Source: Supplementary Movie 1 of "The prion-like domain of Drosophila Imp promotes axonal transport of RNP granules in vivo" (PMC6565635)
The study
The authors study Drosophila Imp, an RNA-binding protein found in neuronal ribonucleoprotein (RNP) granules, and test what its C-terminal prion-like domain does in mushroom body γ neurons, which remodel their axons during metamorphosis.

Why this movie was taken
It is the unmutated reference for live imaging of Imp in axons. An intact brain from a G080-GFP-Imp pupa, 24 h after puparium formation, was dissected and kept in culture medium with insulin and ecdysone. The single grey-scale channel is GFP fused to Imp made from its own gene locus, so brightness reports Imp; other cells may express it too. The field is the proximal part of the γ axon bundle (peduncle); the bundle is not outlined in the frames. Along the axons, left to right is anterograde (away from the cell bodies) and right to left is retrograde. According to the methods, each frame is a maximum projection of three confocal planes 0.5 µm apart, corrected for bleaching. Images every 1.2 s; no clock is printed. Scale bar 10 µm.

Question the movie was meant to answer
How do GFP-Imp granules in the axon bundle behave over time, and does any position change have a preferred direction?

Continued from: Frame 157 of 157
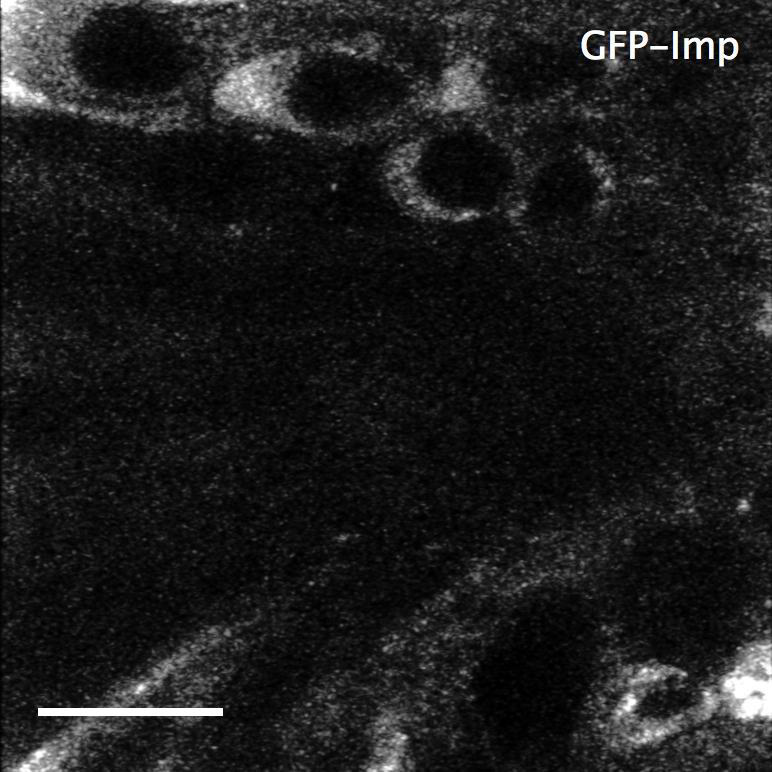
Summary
Imp is an RNA-binding protein that, in earlier work, enters γ axons during remodelling and supports regrowth. Here it fills the cytoplasm of flanking cells, is nearly absent from their nuclei, and appears in the dim axon bundle only as a few faint granules. These alternate between directed runs and pauses, as expected of motor-driven transport on microtubules, and they go both ways. The first granule ran anterogradely from about 13 to 22 s, retrogradely by about 3 µm until 36 s, paused, then advanced about 3.5 µm by 66 s. A second, beside it, ran about 4.5 µm outward while the first went inward, hovered, and later came back. A third, between 62 and 95 s, went about 8 µm outward and then more than 5 µm back. A lower-track granule appeared near 85 s, advanced about 3 µm, stalled, jumped about 3 µm more, and stayed parked from about 109 s to the end, at 187 s. Two other granules moved mainly inward, by about 6 to 8 µm each, and another ran outward at up to 0.8 µm/s. Particles near the flanking cells stayed almost in place, so tissue drift cannot explain the runs. Kinesin and dynein are the likely drivers, but neither was marked.

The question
The movie answers this partly. It shows clearly that GFP-Imp granules in the bundle can be mobile, and that their movement is intermittent and bidirectional: neighbouring granules move in opposite directions at the same time (frames 26–30 and 132–136), and single granules reverse (first granule, frames 20–45; third, frames 53–80). Of about ten granules that could be followed, four, and probably a fifth at frames 155–157, moved outward overall. Two moved inward overall (frames 35–70 and 118–140), and three turned round and gave back most or all of their displacement. This leans toward an anterograde excess but is far too few tracks to establish a bias; several are close to the noise, and movement out of the focal planes cuts tracks short.

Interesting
The lower-track granule held still for about 78 s after its run, keeping its gain, while another granule travelled inward in a neighbouring track to within about 1 µm of it (frame 140). The hold is therefore local to that granule or its axon. It may be docked, perhaps where its RNA is used, blocked in a thin axon, or held by opposing motors. The pause is certain; its cause is not. Imaging microtubules and mitochondria alongside Imp, and partially inhibiting dynein or kinesin, would help separate these.

That granule looked elongated along its path, even when stalled (frame 118), and more compact later (frame 136). It could be a deformable condensate or two touching granules, one of which left focus. I am moderately sure of the shape and unsure of the change. Super-resolution imaging, or two-colour labelling of Imp and a target mRNA, would test it.

A bright Imp spot sits at nearly the same place in the thin process below the bundle in frames 61, 118 and 136. It could be an anchored granule or a local swelling. I am fairly sure it is stationary, but not of the cell type. A membrane marker, cell-type labels and photobleaching recovery would distinguish them.

